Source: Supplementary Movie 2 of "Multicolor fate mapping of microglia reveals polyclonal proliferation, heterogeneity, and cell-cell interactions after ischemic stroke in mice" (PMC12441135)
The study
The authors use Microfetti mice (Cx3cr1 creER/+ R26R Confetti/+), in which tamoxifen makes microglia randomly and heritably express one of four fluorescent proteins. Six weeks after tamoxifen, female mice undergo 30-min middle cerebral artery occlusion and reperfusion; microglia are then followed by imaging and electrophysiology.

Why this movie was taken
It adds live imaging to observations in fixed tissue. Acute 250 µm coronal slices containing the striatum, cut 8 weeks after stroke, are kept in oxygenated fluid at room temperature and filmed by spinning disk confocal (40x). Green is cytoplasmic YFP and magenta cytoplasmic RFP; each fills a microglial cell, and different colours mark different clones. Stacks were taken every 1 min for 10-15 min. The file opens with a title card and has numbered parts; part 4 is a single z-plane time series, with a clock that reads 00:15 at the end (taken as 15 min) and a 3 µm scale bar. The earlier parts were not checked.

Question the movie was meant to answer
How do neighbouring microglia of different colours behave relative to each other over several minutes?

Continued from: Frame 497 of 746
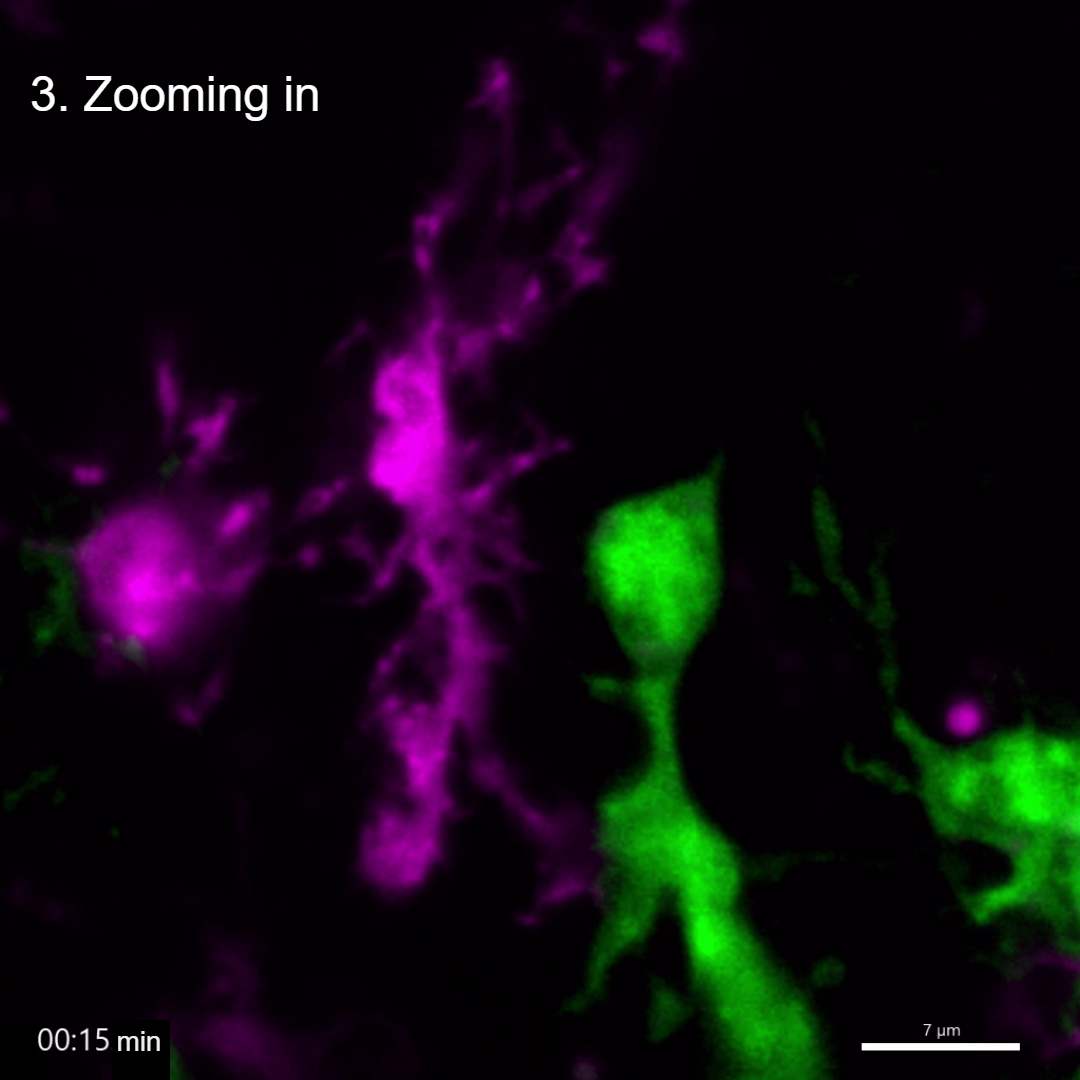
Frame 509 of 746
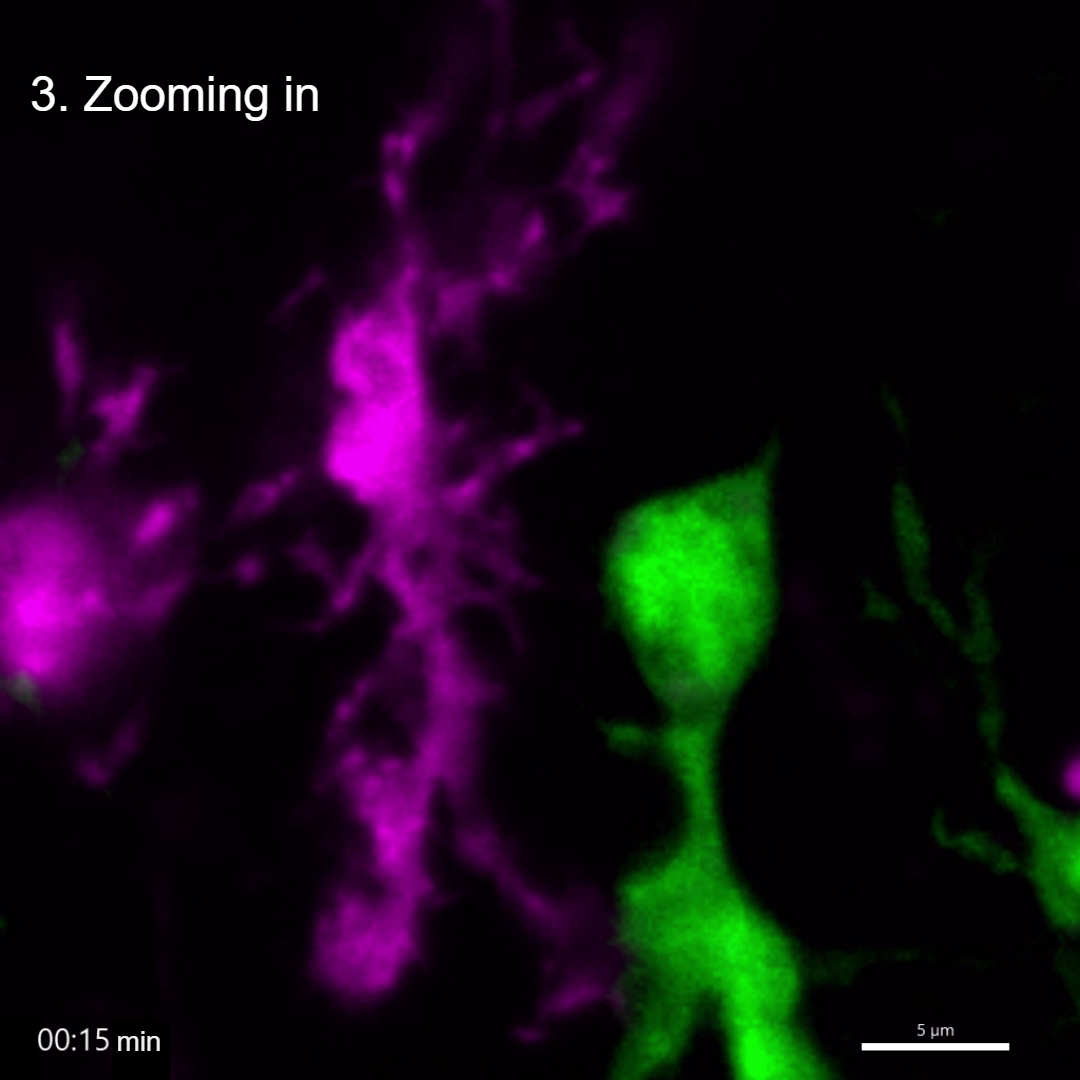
The microglia are still held at 15 min in the same plane, and only the magnification rises, so nothing here reports growth, movement or a new contact.

The YFP-RFP relationships stay as mapped: the nearest RFP tips end about 2-2.5 µm from the sampled YFP soma, while the RFP branch reaches the lower YFP cell's flank through a hazy patch, probably a flattened ending partly outside the plane. The greyness I noted at the bridge also appears elsewhere near that soma's margin, where no RFP process arrives, so it is weaker evidence for contact; faint autofluorescence or background is as likely.

Between the central RFP cell and its RFP neighbour, fine process pieces and a small bead lie across a gap of several micrometres. Their fields may interdigitate too, but with a shared label I cannot tell which cell owns each piece, which is why the YFP-RFP border is the more informative one.

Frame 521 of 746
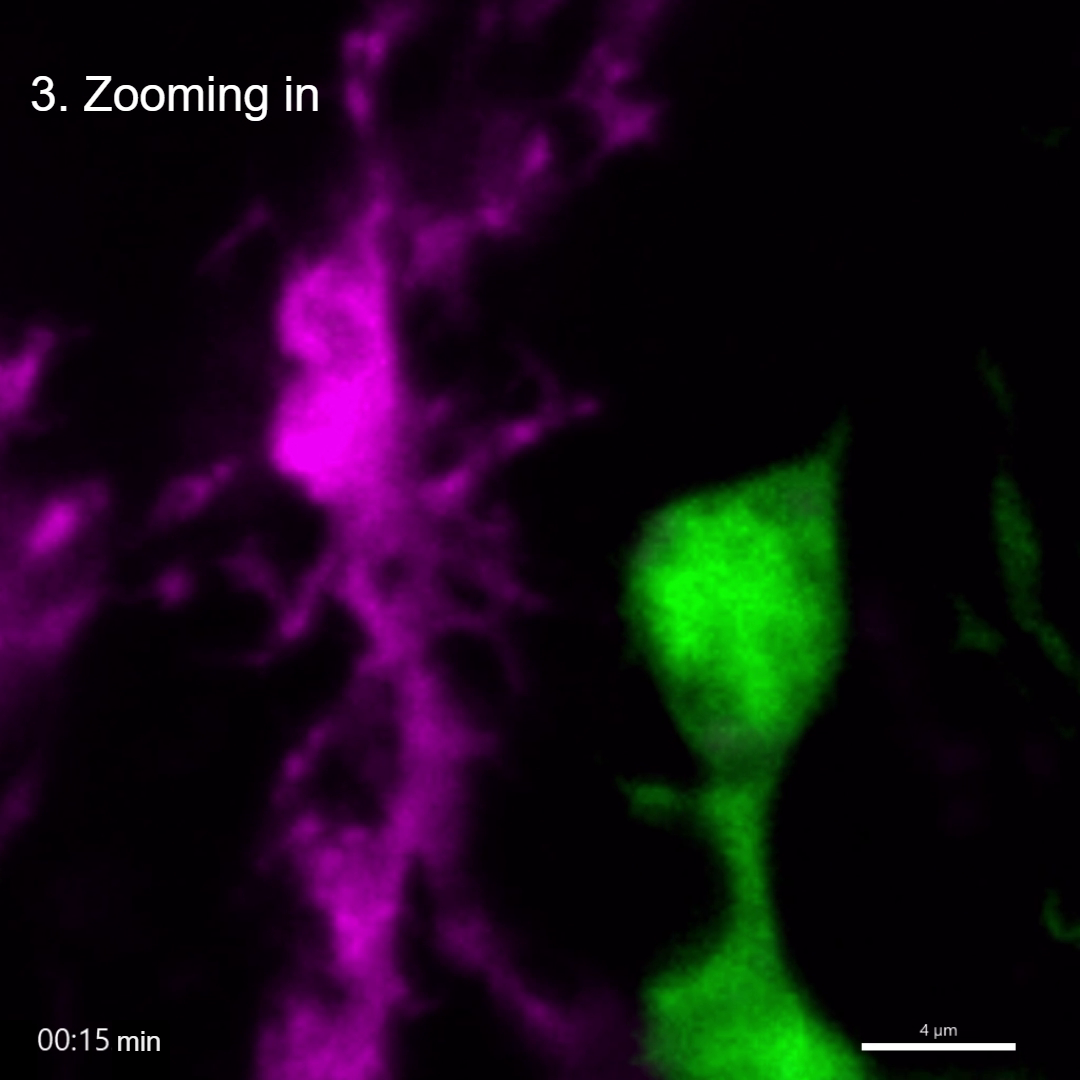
The microglia are still held at 15 min in the same plane, and only the magnification rises. The sampled YFP soma stays about 5.6 µm wide by the scale bar and the nearest RFP tips remain about 2-2.5 µm away, so nothing has grown or moved closer.

The closer view adds that the YFP side has reach of its own. A blunt projection about 2 µm long leaves the YFP bridge just below the dip and points toward the RFP arbor, stopping about 3-4 µm short in this plane. Its blunt end is probably where the process leaves the section: in the full stack a faint process about 5 µm long continues from this site, runs alongside the soma and persists through the recording, and the depth scan placed it at other levels. If the dip is a boundary between two cells, this process belongs to the lower YFP cell. Reach across this border may therefore run both ways, but no contact between it and RFP is shown.

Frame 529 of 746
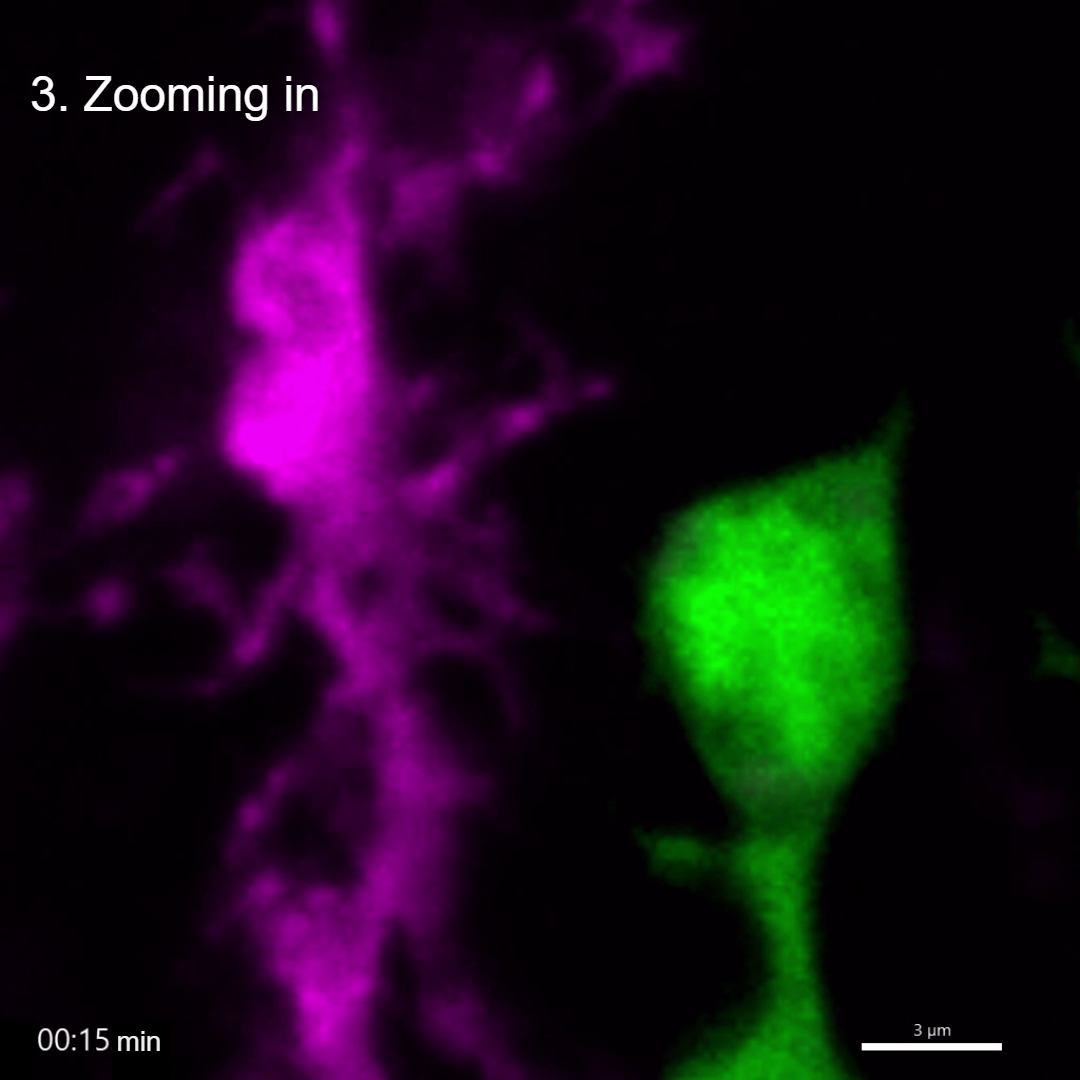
The microglia are still held at 15 min in the same plane. Only the magnification rises: the sampled YFP soma remains about 5.5 µm wide and the nearest RFP tip still stops about 2 µm short, so no contact has formed or broken.

The closer view adds a detail to the one-cell-or-two question for the central RFP microglia. The upper part of its main body has a dimmer centre within a brighter rim, whereas the earlier dark spot lay in the dimmer side lobe, which is out of focus at this level. Hollows in two bodies at two depths could be two nuclei, and so two sister cells, or one nucleus and a vacuole in a single cell; the different RFP levels lean slightly toward two. The notch seen here divides two parts of the main body, along whose flank RFP runs unbroken, so those parts are probably one soma.

The dark gap facing the YFP soma is probably filled with unlabelled neuropil or glia, so a probing tip would have to thread through narrow extracellular space.

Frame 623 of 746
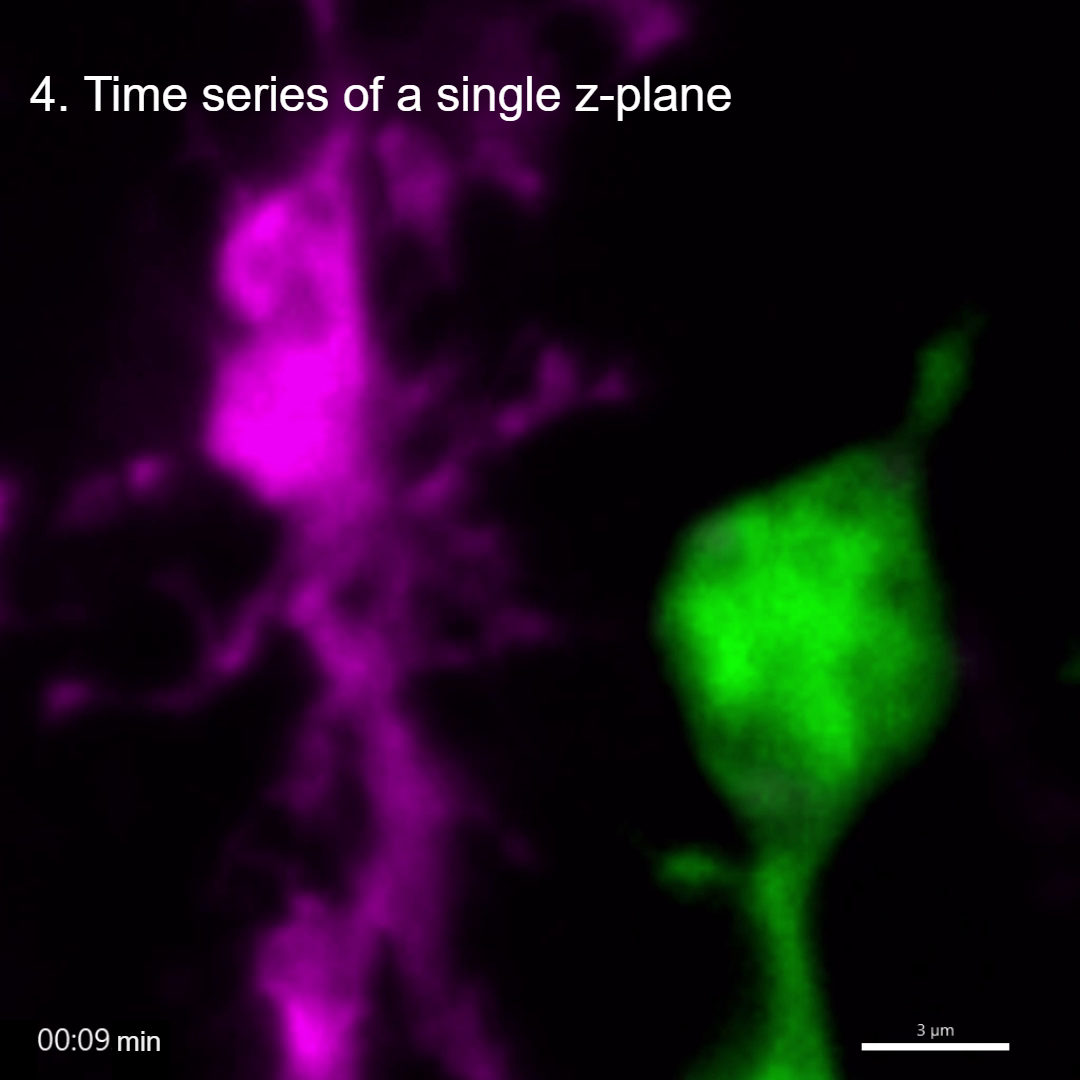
Replayed from the start in one plane, the RFP microglia's fine process reaches the YFP soma within the same optical section, so the earlier approach is unlikely to be cells stacked in projection. The process is faint and just short at 0 min, then meets or nearly meets the soma's edge from 1 to 6 min, with a swollen tip at 4 and, most strongly, 5 min. It is about half a micrometre short at 7 min, roughly 1 µm at 8 min and about 2 µm at 9 min, so most of the withdrawal falls between 7 and 9 min, at a little under 1 µm/min. Actin disassembly probably drives it, though a tip tilting out of the plane would look similar.

A second RFP spot, faint at 5 min, lies lower on the soma's flank at 6-7 min and is gone by 9 min, perhaps another probing tip. The soma neither dents nor is cupped, which fits surveillance.

The YFP projection facing the RFP arbor is absent at 0 min and loses its base at 2-3 min in this plane. Because most of that process runs at another depth, these changes may be small shifts in focus and do not show that the YFP cell moved it.

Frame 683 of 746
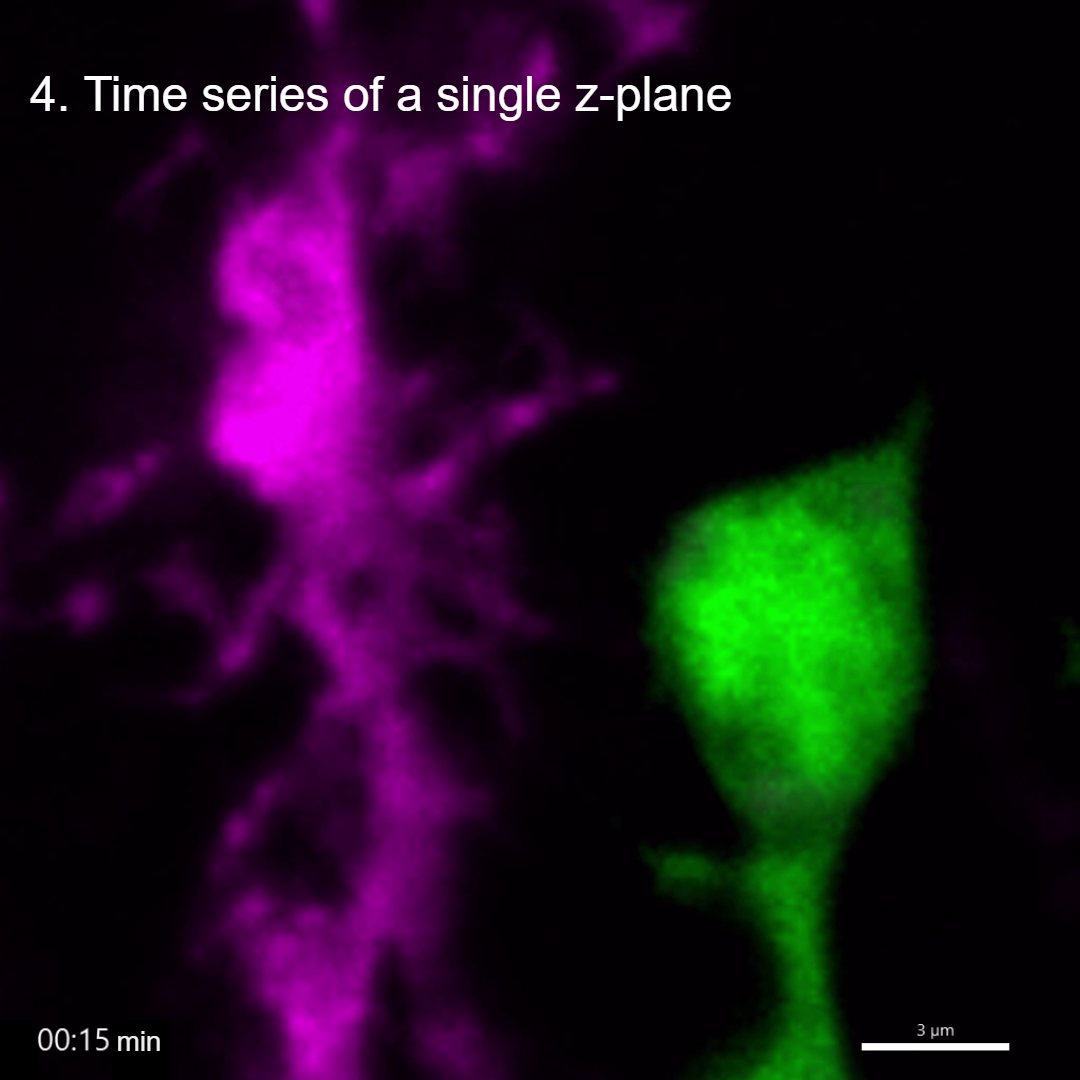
The RFP microglia samples the same YFP soma a second time, now seen in one plane. RFP lies beside the soma by 11 min, abuts its edge at 12 min, and at 13 min a fine process links that site to the central RFP arbor. At 11-12 min the near-soma piece is not visibly joined to the arbor, so part of the process probably ran out of the plane. By 14 min only a small detached-looking spot remains just off the edge, and by 15 min the nearest tip is about 2 µm short. This contact lasts about 3 min, against about 6 min for the first. It returns to within about half a micrometre of the first site along the flank, perhaps along a preferred route or cue, and again leaves no cup.

The curved YFP process that appears beside the soma at 11 min and largely drops out by 12 min is not a new extension: the full stack shows it lying there throughout, mostly at another depth, so it only crosses this plane briefly. It does not visibly meet RFP in this plane.

From 13 to 15 min the upper YFP process draws into the soma, leaving a pointed corner as that flank narrows slightly, probably by actomyosin pulling. Its tip moves only about 1.5 µm in this plane because the section cuts off the outer part of the process; the stack showed nearly 4 µm. Following the contact does not show it was caused by it.

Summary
Microglia keep their cell bodies in place and survey the tissue by extending and retracting fine, actin-rich processes. In this striatal slice, eight weeks after stroke, RFP and YFP microglia of separate labelled lineages sit only 10-20 µm apart, with same-label cells grouped, which fits local proliferation of founder cells.

One RFP microglia sampled a YFP neighbour's soma twice. A fine process met or nearly met its edge from 1 to 6 min, then withdrew at a little under 1 µm/min to leave a gap of about 2 µm by 9 min. RFP was back at much the same flank at 11-13 min and was about 2 µm short again at 15 min. No cup formed and the soma did not dent, so this looks like surveillance rather than engulfment.

The YFP cell's upper process shortened by nearly 4 µm between 2 and 4 min, partly regrew, and shortened by about as much again from 12 to 15 min. A fainter YFP process facing the RFP arbor lay beside the soma at another depth; its comings and goings in the single plane are not evidence of movement. Meanwhile, a thicker RFP branch stayed against the lower YFP cell throughout. Actin turnover probably drives these movements, but it was not labelled.

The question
Partly answered. Neighbouring microglia of different lineages hold their somata still while their fine processes probe across the border, touching or nearly touching a neighbour's soma for minutes, withdrawing and returning. Longer-lasting appositions coexist with this probing. The stack series shows the arrangement and first approach and withdrawal (frames 123-211) and the revisit (frame 269). The single-plane replay (frames 529-683) makes stacking in depth an unlikely explanation. The depth scan and zoom (frames 287-529) hold one time point, so they show arrangement only. Cytoplasmic label cannot prove membrane contact, and one marked pair in one slice, without an uninjured or same-label comparison, cannot show how common this is or whether stroke causes it.

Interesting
The second RFP visit reached the YFP soma within about half a micrometre of the first site along its flank. This could mean a local cue or a preferred path through the neuropil. Confidence is low, with two visits. In other slices, baseline surveillance needs the potassium channel THIK-1 rather than P2Y12, while outgrowth toward damage needs P2Y12 (PMC5783715). Longer, faster recordings with each blocked in turn could show whether the return is ordinary surveillance or purinergic guidance.

The YFP cell's upper process withdrew during the first visit and again as the second ended, and regrew in part between them. Contact might prompt remodelling, or the process may simply cycle on a similar timescale; confidence in the two retractions is high, in a causal link very low. Comparing retractions after contacts and after matched contact-free periods, with calcium imaging, would test this.

A bridge about 1-1.5 µm wide, with an abrupt dip in YFP that persists through the recording, joins the sampled soma to the lower YFP cell. They may be sister cells pressed together or still connected, or one cell leaving the plane; I lean moderately toward two cells. Photobleaching one soma would show whether cytoplasm is shared, and nuclear and membrane labels would count cells and reveal any boundary.

